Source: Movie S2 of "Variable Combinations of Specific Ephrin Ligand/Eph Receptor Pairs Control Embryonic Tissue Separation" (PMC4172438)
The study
The authors ask how ectoderm and mesoderm are kept apart in the Xenopus gastrula. They use tissue explants and dissociated single cells, and alter cell-surface signals, cadherin adhesion and myosin activity.

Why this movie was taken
It is the myosin-inhibitor condition in a set of single-cell contact assays. Early gastrula tissues were dissociated and the cells mixed and plated on fibronectin-coated glass in 100 µM blebbistatin, a myosin inhibitor. Ectoderm cells express membrane-targeted GFP (green) and mesoderm cells membrane-targeted Cherry (red). There is a single panel. Imaging was by spinning disc confocal with a 40x oil objective; the general method merges two to three z planes. The methods give one image every 2 to 5 min and filming for 2 h, but the exact interval and length of this clip are not stated. No clock or scale bar is visible in the frames supplied.

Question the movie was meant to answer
With myosin inhibited, how do ectoderm and mesoderm cells behave where they meet cells of the other tissue?

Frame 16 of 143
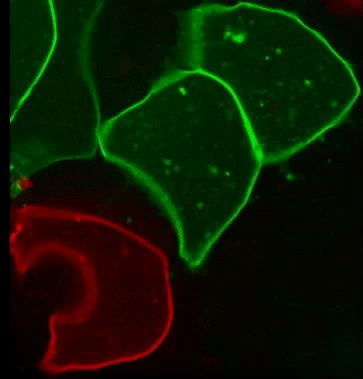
Two embryonic tissues that normally stay apart are mixed here as single cells: ectoderm, outlined by membrane GFP, and mesoderm, outlined by membrane Cherry. Cells of both tissues adhere through cadherins. From other work on this boundary, ephrins and Eph receptors meeting across it activate Rho and myosin II, so the cortex contracts, the cells pull apart, and cadherin contacts cannot settle; adhesion then resumes and the cycle repeats. Blebbistatin blocks myosin's motor activity but should leave Eph–ephrin recognition intact, so the experiment asks whether cells that can still sense the other tissue can separate without contractile force.

At this point the ectoderm cells are already joined to each other. Two share a long, smooth contact, brighter than most free edges probably because two labelled membranes are pressed together, and a third touches the pair at a narrow point. The nearby mesoderm cell is broad and deeply concave on one side, with pointed corners, a shape that fits a weakly tensed cortex but does not prove it. Its broad, hazy inner edge is probably membrane sloping through the merged planes. A dark gap still separates it from the tapered ectoderm cell beside it, so the test contact has not yet formed in this plane.

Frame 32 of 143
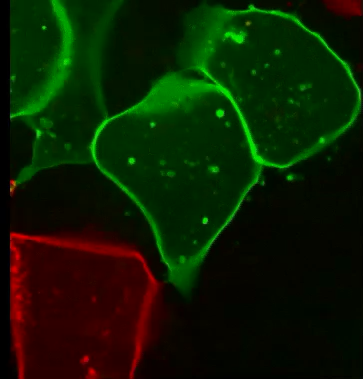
The ectoderm and mesoderm cells have met once and already partly parted. The ectoderm cell's tapered end first came to lie against the mesoderm cell's rounded side with no resolvable gap. By the current frame the mesoderm flank has drawn back, and most of that contact has opened into a dark cleft. The mesoderm surface is left as a pointed corner facing the ectoderm tip, with only dim haze between them. One adhesive spot or a fine thread still holding while the mesoderm cell withdrew would pull out such a corner, though these planes cannot show whether the membranes touch. A brief meeting followed by withdrawal resembles a repulsion cycle, so it warns against assuming that blebbistatin abolishes separation from the start. The mesoderm cell was also reshaping elsewhere, so Eph–ephrin signalling need not be the cause.

Both cells remain motile: the mesoderm cell has filled its concavity, and the ectoderm cell has spread hazy, sheet-like membrane from its tip and opposite side. Actin polymerization can probably drive such spreading without myosin force. Among ectoderm cells, the long contact persists but opens slightly at one end, while the former point contact with the third cell has broadened, so adhesion still extends under blebbistatin.

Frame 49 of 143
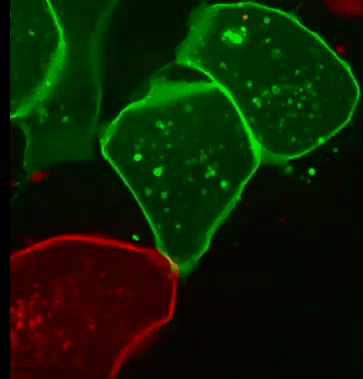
The ectoderm and mesoderm cells have closed the cleft between them and now press together over a short contact. The mesoderm cell drove most of this: its pointed corner rounded out and advanced along the ectoderm tip, first narrowing the gap, then pushing a small lobe against it. GFP and Cherry now overlap there, so the membranes are touching or one overlies the other in the merged planes; overlap alone does not prove cadherin bonds. Neither cell recoils. That fits Eph–ephrin signalling lacking the myosin force to pull the cells apart, though only a few distinct images cover this interval, so repulsion could still come later.

Blebbistatin has not frozen the cells. The paired ectoderm cells keep their long contact while the gap at one end widens beneath a thin membrane bridge. The contact with the third ectoderm cell, which had broadened, has narrowed to a corner, so same-tissue contacts also remodel, probably through protrusion and shifting attachment to fibronectin.

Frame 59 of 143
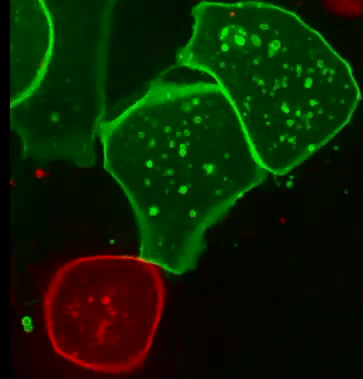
The ectoderm-mesoderm contact survives a large change in the mesoderm cell, though it does not clearly grow. The mesoderm cell has drawn in from a wide, angular spread to a compact, rounded body, yet it stays joined to the ectoderm cell. The ectoderm tip has widened into a foot, but only one side of its end meets the mesoderm surface, where GFP and Cherry touch with no visible gap; the rest overhangs a free edge where the rounded cell curves away. A contact that holds through this withdrawal suggests real adhesion, and fits a failure of contractile separation under blebbistatin.

The rounding happens in a single step between distinct images, after which the cells look unchanged, so its course is unseen. Loss of grip on fibronectin, entry into mitosis, residual myosin activity or light damage could each explain it: blue light used to image GFP can inactivate blebbistatin and make it toxic to cells (PMC4886532).

The ectoderm pair's contact has extended at its free-opening-opposite end. The corner contact with the third ectoderm cell has broadened again, although a cleft persists below it, so same-tissue adhesion keeps remodelling too.

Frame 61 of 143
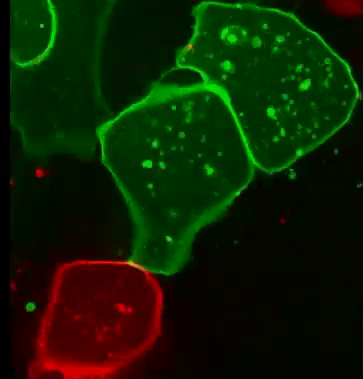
The mesoderm cell is spreading again while staying attached to the ectoderm cell. Its rounded outline becomes angular, and the side away from the contact extends into a broad, hazy margin with a small lobe, probably actin-driven protrusion gripping fibronectin. This makes mitosis a weaker explanation for the earlier rounding and favours a temporary loss of grip. The ectoderm foot shifts sideways along the mesoderm cell's shoulder, where GFP and Cherry now overlap more brightly in a short patch; the rest of the foot's end remains free. The contact therefore moves without breaking, even as the mesoderm cell extends away from it, as expected if contractile separation is blocked.

The paired ectoderm cells remodel in parallel: their contact advances into the bridged gap, which shortens, while the opposite end draws back slightly. Adhesion is thus lost and gained at the edges of a persistent contact. All this appears in one step between images, so protrusion and sliding cannot be ordered.

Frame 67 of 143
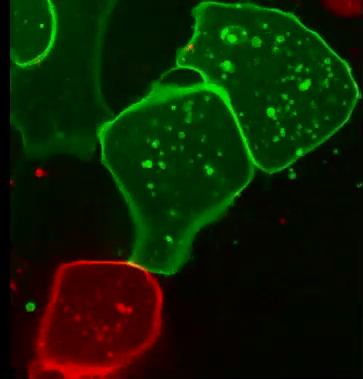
The ectoderm and mesoderm cells show no resolvable change: they remain joined along the same short patch of overlapping GFP and Cherry, the mesoderm cell keeps its broad far margin, and the ectoderm pair keeps both its long contact and the bridged gap. Even the internal granules of both cells hold their positions, although they would be expected to jostle over minutes in living cytoplasm. These frames therefore probably repeat one recorded moment rather than follow the cells through a pause.

The stillness should not be counted as added time without repulsion, nor as a sign that blebbistatin has stopped movement. The evidence that the contact resists separation still comes from the earlier steps, when it survived the mesoderm cell's rounding and respreading.

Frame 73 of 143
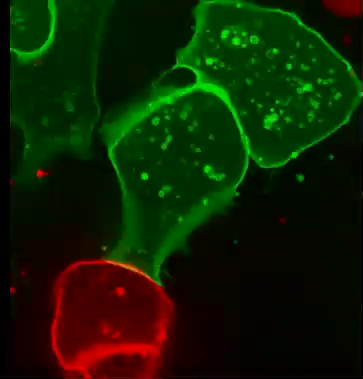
The ectoderm and mesoderm cells have enlarged their contact instead of separating. GFP and Cherry now overlap along nearly the whole end of the ectoderm foot, where before they met only at one corner. The foot has spread along the mesoderm shoulder on one side and closed its free end against it on the other, and the mesoderm surface curves smoothly beneath. This resembles cadherin adhesion zippering outward from an established patch, although cadherin is not labelled and some overlap may come from merged planes. Without myosin-driven cortical pull, Eph–ephrin signalling would have little force to oppose such growth.

A same-tissue contact fails at the same moment. The third ectoderm cell, attached to the pair at a corner until now, draws away and leaves a narrow, dim cleft. Cells can therefore still let go under blebbistatin, probably when weak attachments are outpulled as each cell spreads on fibronectin.

Fine GFP-marked threads at the foot's free corner are probably retraction fibres or small filopodia. A hazy, concave Cherry fold appears at the mesoderm cell's far margin. The ectoderm pair stays joined, but its contact shortens slightly at the end away from the bridged gap. One step contains all these changes, so zippering itself is inferred.

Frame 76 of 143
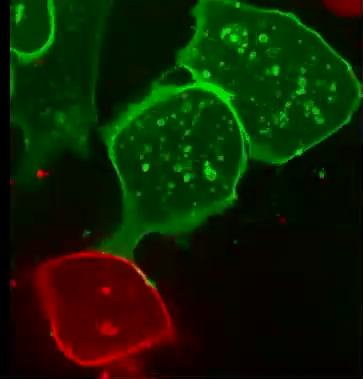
The ectoderm cell has given up part of its contact with the mesoderm cell without letting go. Its foot has narrowed, and the edge on the side that had just closed against the mesoderm shoulder is drawn back into a smooth concave arc, while the other side still meets the mesoderm surface. Beyond the arc, a streak of overlapping GFP and Cherry and a small GFP-rich bead remain on the mesoderm cell, where the foot used to end. Ectoderm membrane probably stayed stuck there as the rest withdrew, either torn off or joined by a thin strand outside these planes. Strong local adhesion would do this. So might Eph–ephrin trans-endocytosis, in which cells tear off and take in patches of a partner's membrane (PMC6781437), but nothing here shows uptake.

The retreat could reflect membrane tension, lost fibronectin grip or residual myosin activity, so it need not be Eph–ephrin repulsion. The mesoderm cell also changes shape, its folded far margin becoming convex between pointed, hazy corners. The ectoderm pair remains joined as its bridged gap shrinks, but a clear dark gap now separates it from the third ectoderm cell: that same-tissue contact is lost while the mixed one holds.

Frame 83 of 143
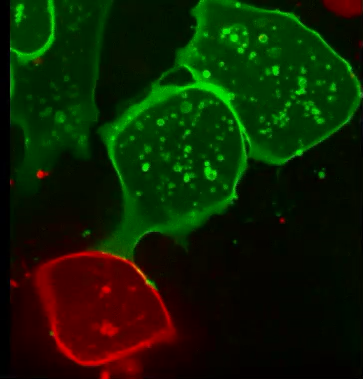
The ectoderm and mesoderm cells hold the same partial contact, with no resolvable movement. The foot, its concave edge and the mesoderm corners keep their positions, and so do the granules inside both cells. This is therefore probably one recorded moment repeated, with fine detail becoming clearer only as video compression eases, so it adds no time without repulsion.

The clearer detail does refine the last note. The overlapping GFP and Cherry now seem to run along the mesoderm surface from near the foot's base to the GFP-rich bead. That makes a thin strip of ectoderm membrane, still joined to the cell and stuck to its neighbour, somewhat more likely than a torn fragment, though a break outside these planes remains possible. Such a strip would fit an ectoderm edge that withdrew while adhesion held locally. In the ectoderm pair, a narrow slit is resolved at the contact's end away from the bridged gap, so those membranes are not tightly sealed there.

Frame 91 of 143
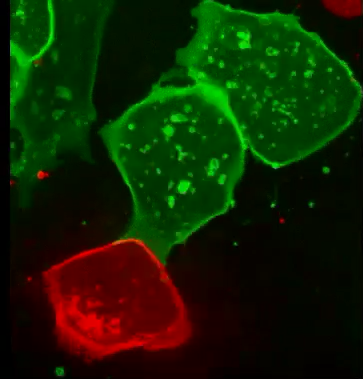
The ectoderm and mesoderm cells nearly lose their contact, then rebuild it. First the ectoderm foot shortens and the mesoderm cell shifts toward it, leaving the foot's hazy end against one mesoderm corner with little GFP–Cherry overlap; the length of shared edge falls by about half or more, but no dark gap opens. The GFP-rich bead stays on the mesoderm surface, now with no visible link to the foot. This weakens my earlier preference for a connecting strip and makes a torn-off, still-adherent fragment more likely.

In the next step the foot advances along the mesoderm shoulder, and overlap returns around the corner. The bead is replaced by a small, mostly Cherry spot with some GFP just beyond the foot's tip, perhaps the same fragment, though its identity cannot be traced across the step. Partial retreat therefore does not become separation, as expected if contractile force is missing.

Membrane Cherry gathers at the mesoderm cell's far side, probably as folded membrane and vesicles, where a rounded lobe gives way to a broad margin. In the ectoderm pair, the slit opens into a notch, shortening that end of an otherwise lasting contact.

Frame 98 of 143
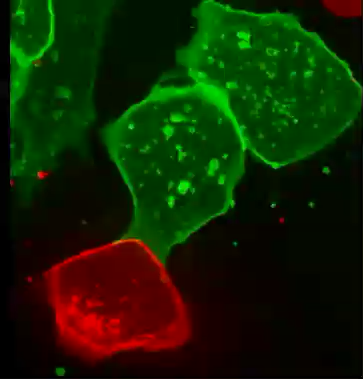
The ectoderm and mesoderm cells stay joined without resolvable movement. The ectoderm foot still covers the mesoderm corner, with GFP–Cherry overlap strongest around the corner, and the membrane-rich clusters inside the mesoderm cell and the granules inside the ectoderm cells keep their places. This is probably the same recorded moment held again; the mesoderm cell's far margin and the ectoderm pair's bridged gap look softer only because video compression blurs them. The interval therefore adds no time without repulsion, and the evidence for a contact that resists separation remains its recovery in the preceding step.

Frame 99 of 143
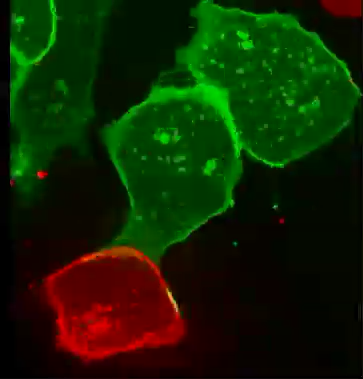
The ectoderm cell broadens its hold on the mesoderm cell even as the mesoderm surface draws back slightly. The ectoderm foot spreads to the other side of the mesoderm corner, which rounds beneath it, and GFP–Cherry overlap thickens from a thin line into a crescent. Ectoderm membrane is probably sliding over or under its neighbour, though a tilted contact in the merged planes would look similar. Either way, a contact that follows a receding partner is what adhesion unopposed by myosin-driven separation should produce.

On its other side the foot retreats a little. Farther along that mesoderm edge a bright streak of GFP and Cherry appears, with no visible link to the foot. It may be the earlier mixed spot, flattened and shifted, which would favour stuck ectoderm membrane, but an unseen strand remains possible.

The mesoderm cell narrows and one flank turns concave, while granules in both tissues rearrange, so this is a new recorded moment. The ectoderm pair keeps its contact.

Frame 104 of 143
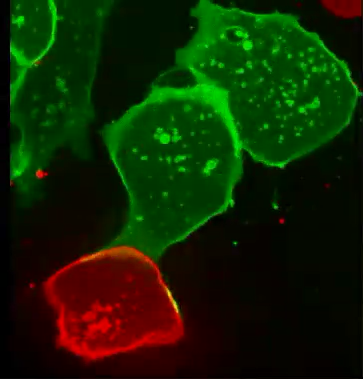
The ectoderm and mesoderm cells stay joined with no resolvable movement. The foot, the mesoderm corners and the granules in both tissues hold their places while fine detail sharpens, so this is probably one recorded moment again, adding no time without repulsion.

The sharper detail does clarify the contact. A thin Cherry edge now bounds the crescent, and the GFP overlap lies inside it, within the mesoderm cell's outline. Ectoderm membrane therefore probably extends a short way under or over its neighbour, although a sloping interface remains possible. Such overlap would give adhesion more area than the edge alone suggests, and fits cells that do not contract away from each other.

The streak farther along the mesoderm surface is continuous, with GFP toward its outer side and only Cherry resolved between it and the foot. This favours ectoderm membrane left stuck there, but cannot exclude a thin link outside these planes. Between the paired ectoderm cells, a thin arched membrane still spans the gap.

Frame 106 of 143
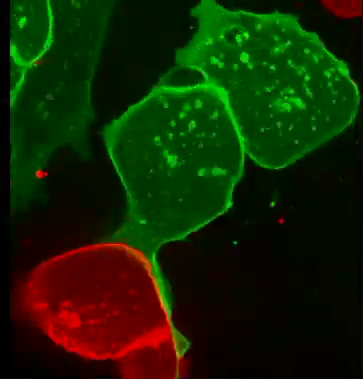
The ectoderm cell now holds the mesoderm cell along most of one flank, and the shared edge roughly doubles in length. A GFP-rich strip runs from the foot down that flank to a small triangular lobe, and a thin thread of GFP and Cherry continues along the edge of a broad, hazy Cherry region that appears beyond the mesoderm cell's far corner. That region may be a sheet the cell has extended, or a second mesoderm cell coming into view against it. The strip passes where the isolated streak lay, so my preference for torn-off membrane is weakened: a hidden strand may have come into these planes, or the foot may have grown over the remnant. Stretching of stuck ectoderm membrane by spreading mesoderm is also possible. All of this appears in one step, so its order is unseen.

The overlap crescent has moved around the mesoderm shoulder toward the strip, thinning on the other side. Ectoderm protrusion is strong, probably through actin polymerization, and contact lengthens rather than breaks, as expected without contractile separation. The ectoderm pair stays joined, its broad contact band narrowing to a sharper line.

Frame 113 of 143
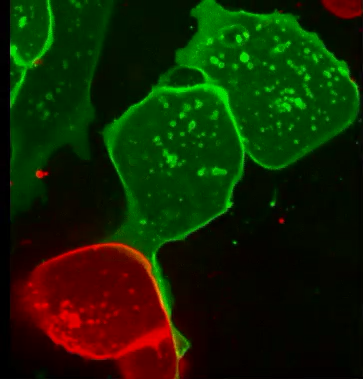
The ectoderm and mesoderm cells keep their long flank contact with no resolvable movement. The foot, the triangular lobe and the granules in both tissues hold their places while fine detail sharpens, so this is probably one recorded moment again and adds no time without repulsion.

The clearer detail supports a living link over an isolated remnant: the GFP-rich strip runs without a visible break from the ectoderm foot to the lobe, lying just outside the mesoderm cell's Cherry edge. Ectoderm membrane is therefore probably drawn out along its neighbour and held there by adhesion, though whether the ectoderm cell extended it or spreading mesoderm pulled it remains unknown. Faint Cherry within and beyond the lobe suggests that part of the hazy mesoderm region lies under or over it. A bright Cherry band separates that region from the mesoderm body. It could be the body's sloping side above its own sheet, or membrane shared with a second mesoderm cell.

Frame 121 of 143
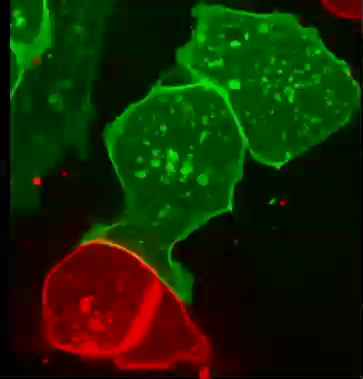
The ectoderm cell now cups the mesoderm cell, replacing a narrow flank contact with a broad one. In the first step its foot fans out across the mesoderm cell's near face, and a continuous line of overlapping GFP and Cherry follows that curved surface. Short spikes on the newly spread side suggest actin-driven protrusion, while adhesion probably holds the advancing membrane. The flank strip shortens and its triangular lobe disappears with no resolved remnant, which supports a living extension over a torn fragment.

The hazy mesoderm region has become a compact lobe with its own bright outline and Cherry spots inside, set off from the body by a broad band. This strengthens the case for a second mesoderm cell, though a lobe of the same cell is possible. In the next step it spreads into a broad triangle. The ectoderm strip widens into a blunt lobe and loses its bright overlap at the tip, and the contact also retreats slightly on the opposite side. Yet its middle holds, so losses at the edges do not spread into separation, as expected without contractile repulsion. The ectoderm pair stays joined while its bridged gap first rounds, then narrows.

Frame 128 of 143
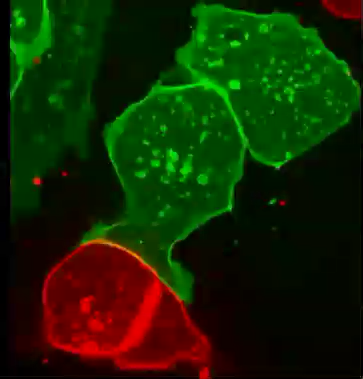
The ectoderm and mesoderm cells keep their broad, cupped contact with no resolvable movement. The ectoderm foot, the blunt flank lobe, the triangular mesoderm region and the granules in both tissues hold their places while fine detail sharpens, so this is probably one recorded moment again. It adds no time without repulsion and does not show that the contact has stabilised.

The overlap of GFP and Cherry is strongest as a smooth, unbroken line across the mesoderm cell's near face and fades toward the flank lobe, whose GFP-rich membrane still borders the mesoderm edge. The ectoderm cell is therefore probably pressed most closely against the rounded body, and less so along the triangular region. Faint Cherry also tints the ectoderm foot beyond this line, perhaps because a thin mesoderm margin lies under or over it, though out-of-focus light or colour blur from compression could do the same.

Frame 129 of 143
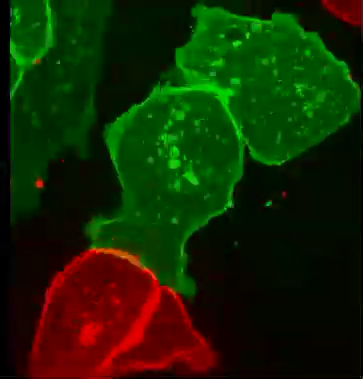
The ectoderm cell keeps hold of the mesoderm cell as the mesoderm cell stretches away from the contact. The mesoderm body lengthens past the edge of the field and its near face draws back slightly, yet the ectoderm foot follows, becoming a broader column as its concave side fills out. Adhesion probably keeps the two surfaces coupled while actin-driven spreading advances the foot.

The contact is redistributed rather than enlarged, and its edge shortens. GFP–Cherry overlap thickens on the crown of the mesoderm body, perhaps because the membranes slide over each other or the interface tilts, but fades toward the flank. There, a notch opens where the body meets the triangular mesoderm region, as the outlines of two touching cells would form; ectoderm membrane lies against it, and the flank lobe shortens. Local loss again stops short of separation, as expected if contractile repulsion is blocked.

The Cherry tint in the foot has largely gone, so it gives little support for a mesoderm margin there. Granules rearrange in both tissues, marking a new recorded moment. The ectoderm pair stays joined, and thin GFP-marked membrane now fills most of its bridged gap.

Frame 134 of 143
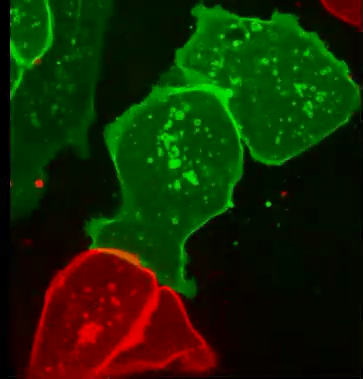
The ectoderm and mesoderm cells remain joined with no resolvable movement. The ectoderm foot, the mesoderm notch and the granules in both tissues hold their places while fine detail sharpens, so this is probably one recorded moment again and adds no time without repulsion.

The clearer detail shows two kinds of contact. On the crown of the mesoderm body, GFP and Cherry fill an even, tapered crescent, as expected if one cell's margin lies over the other's, although a tilted interface remains possible. Toward the flank, a thin Cherry edge borders the GFP foot with no dark gap but little overlap. The overlap loss I described there therefore need not mean detachment.

The triangular mesoderm region is outlined on its own, notched where it meets the body, and divided from it by a band brighter than either free edge. That fits a second mesoderm cell pressed against the first, with two labelled membranes in the band. The triangle's dimmer interior and scarcity of granules would also fit a thin sheet beside the body's sloping side, so the choice stays open.

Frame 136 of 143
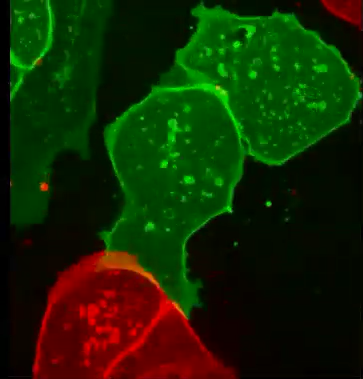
The ectoderm and mesoderm cells deepen their contact by overlapping. The mesoderm cell pushes out a hazy, granule-free Cherry margin over its shoulder. Where this continues under or over the ectoderm foot, the thin GFP–Cherry crescent becomes a broad band, bounded on the inside by the mesoderm body. This supports overlapping protrusions over a merely tilted interface. Actin polymerization probably drives the spread, and neither margin visibly recoils from the other tissue. Overlap alone does not show that repulsion is blocked, because untreated cells could also slide over each other before parting.

Toward the flank, the notch between mesoderm body and triangle closes, and the ectoderm foot advances to a point along the triangle's edge, where overlap returns. The foot gives up some width on the opposite side, so contact is again gained and lost at once. The triangle meanwhile spreads out of the field, and the thick band beside the body sharpens to a thin line still brighter than the free edges, much as two mesoderm membranes meeting edge-on would look; this favours a second mesoderm cell. The ectoderm pair stays joined. One step contains all this, so its order is unseen.

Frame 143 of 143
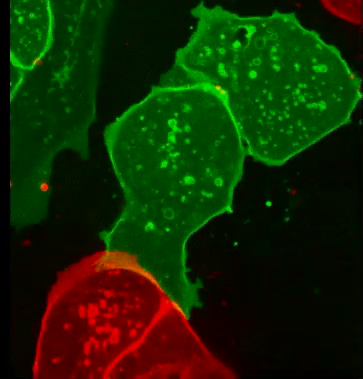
The ectoderm and mesoderm cells end the movie still joined, with no resolvable movement. Contact edges and granules in both tissues hold their places while fine detail sharpens, so this is probably one recorded moment again and adds no time without repulsion.

The sharper detail strengthens the case for overlapping margins: the Cherry margin ends at a distinct edge within the ectoderm foot, while GFP ends raggedly within the mesoderm margin, as two thin protrusions sliding past each other would. Which lies on top is unresolved. A few small Cherry spots now appear in the triangular mesoderm region beyond the sharp dividing line, which adds a little weight to a second mesoderm cell.

Across the movie, this pair touched and largely parted once early on, then rejoined; after that it repeatedly lost contact locally but never visibly separated. The third ectoderm cell, by contrast, let go of its own kind midway and still lies apart. Blebbistatin therefore did not make every contact permanent. The lasting mixed contact fits Eph–ephrin repulsion needing myosin force, but one pair cannot establish the cause.

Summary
Ectoderm and mesoderm cells adhere through cadherins. In other work, Eph–ephrin signalling where they meet raises cortical contractility and breaks adhesion (PMC5537356), with RhoA and Rac downstream (PMC3046958). Blebbistatin should remove myosin force but spare recognition and actin-driven protrusion.

At frame 16 a gap separated the ectoderm and mesoderm cells. They touched at 24, but by 31 the mesoderm flank had withdrawn and most of that contact had opened. They rejoined by 46. The contact then survived the mesoderm cell's rounding (54–59) and respreading (61), lengthened (69–73), partly retreated (76), nearly failed (84) and recovered (91). From 106 the ectoderm cell spread along the mesoderm flank, roughly doubling the shared edge, and by 114–121 it cupped its neighbour. At 136–143 the margins overlapped in a broad band.

The ectoderm pair stayed joined throughout, but a third ectoderm cell lost its contact with the pair at 69–76 and stayed apart.

Frames 1–15 are a title card; the rest hold 17 distinct images. If each is one time point at the stated 2–5 min, they span about 32–80 min, but the interval is unconfirmed.

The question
Largely answered for one pair. With myosin inhibited, the ectoderm and mesoderm cells rejoined after one early parting, stayed together through 13 successive images (46–143) and extended their contact, despite local losses. In the companion untreated movie (S1), mixed contacts open within one or two images while same-tissue contacts last.

This fits repulsion requiring myosin force, with three limits. The opening at 31 shows that early withdrawal remained possible. Loss of the third ectoderm cell shows that separation itself does not need full myosin activity, so persistence of the mixed contact is not just general immobility. And one pair, without a report of Eph signalling, cadherin or myosin, cannot establish cause. Detachments between images could be missed; blue light can inactivate blebbistatin and make it toxic, and at 100 µM it can precipitate (PMC4886532).

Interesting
1. A same-tissue contact failed (69–76) as the mixed contact grew. Blebbistatin may leave each contact's fate to adhesion and opposing traction on fibronectin. The event is clear, its cause a guess. Filming many pairs on strongly and weakly adhesive substrates would test it.

2. The ectoderm and mesoderm margins overlap as thin sheets at 136–143. Similar overlap precedes detachment in untreated Movie S1, so blebbistatin may not permit overlap but prevent its ending. Confidence is moderate. Measuring overlap duration in separate z planes, with and without blebbistatin or Eph blockade, would test it.

3. Ectoderm membrane seems to remain on the mesoderm surface after the foot retreats (76–84, 99). It could be a torn fragment, a strand (favoured at 106–113), or membrane being taken up by Eph–ephrin trans-endocytosis (PMC6781437). Confidence is low. Fast z-stacks, bleaching one end, and labelled ephrin would separate these.

4. GFP-marked granules in the central ectoderm cell rise about threefold by 84–90 and remain about double at the end, and its diffuse GFP signal about doubles; untreated cells show no comparable rise. Endocytosis, flattening, or light and drug stress could explain this. The rise is clear, its cause uncertain. Dye uptake, an endosome marker and less light would help.

5. From 106 a triangular mesoderm region beside the main cell may be a second mesoderm cell rather than a sheet: it has its own outline and a bright dividing line. I slightly favour a second cell; a nuclear label would settle it.

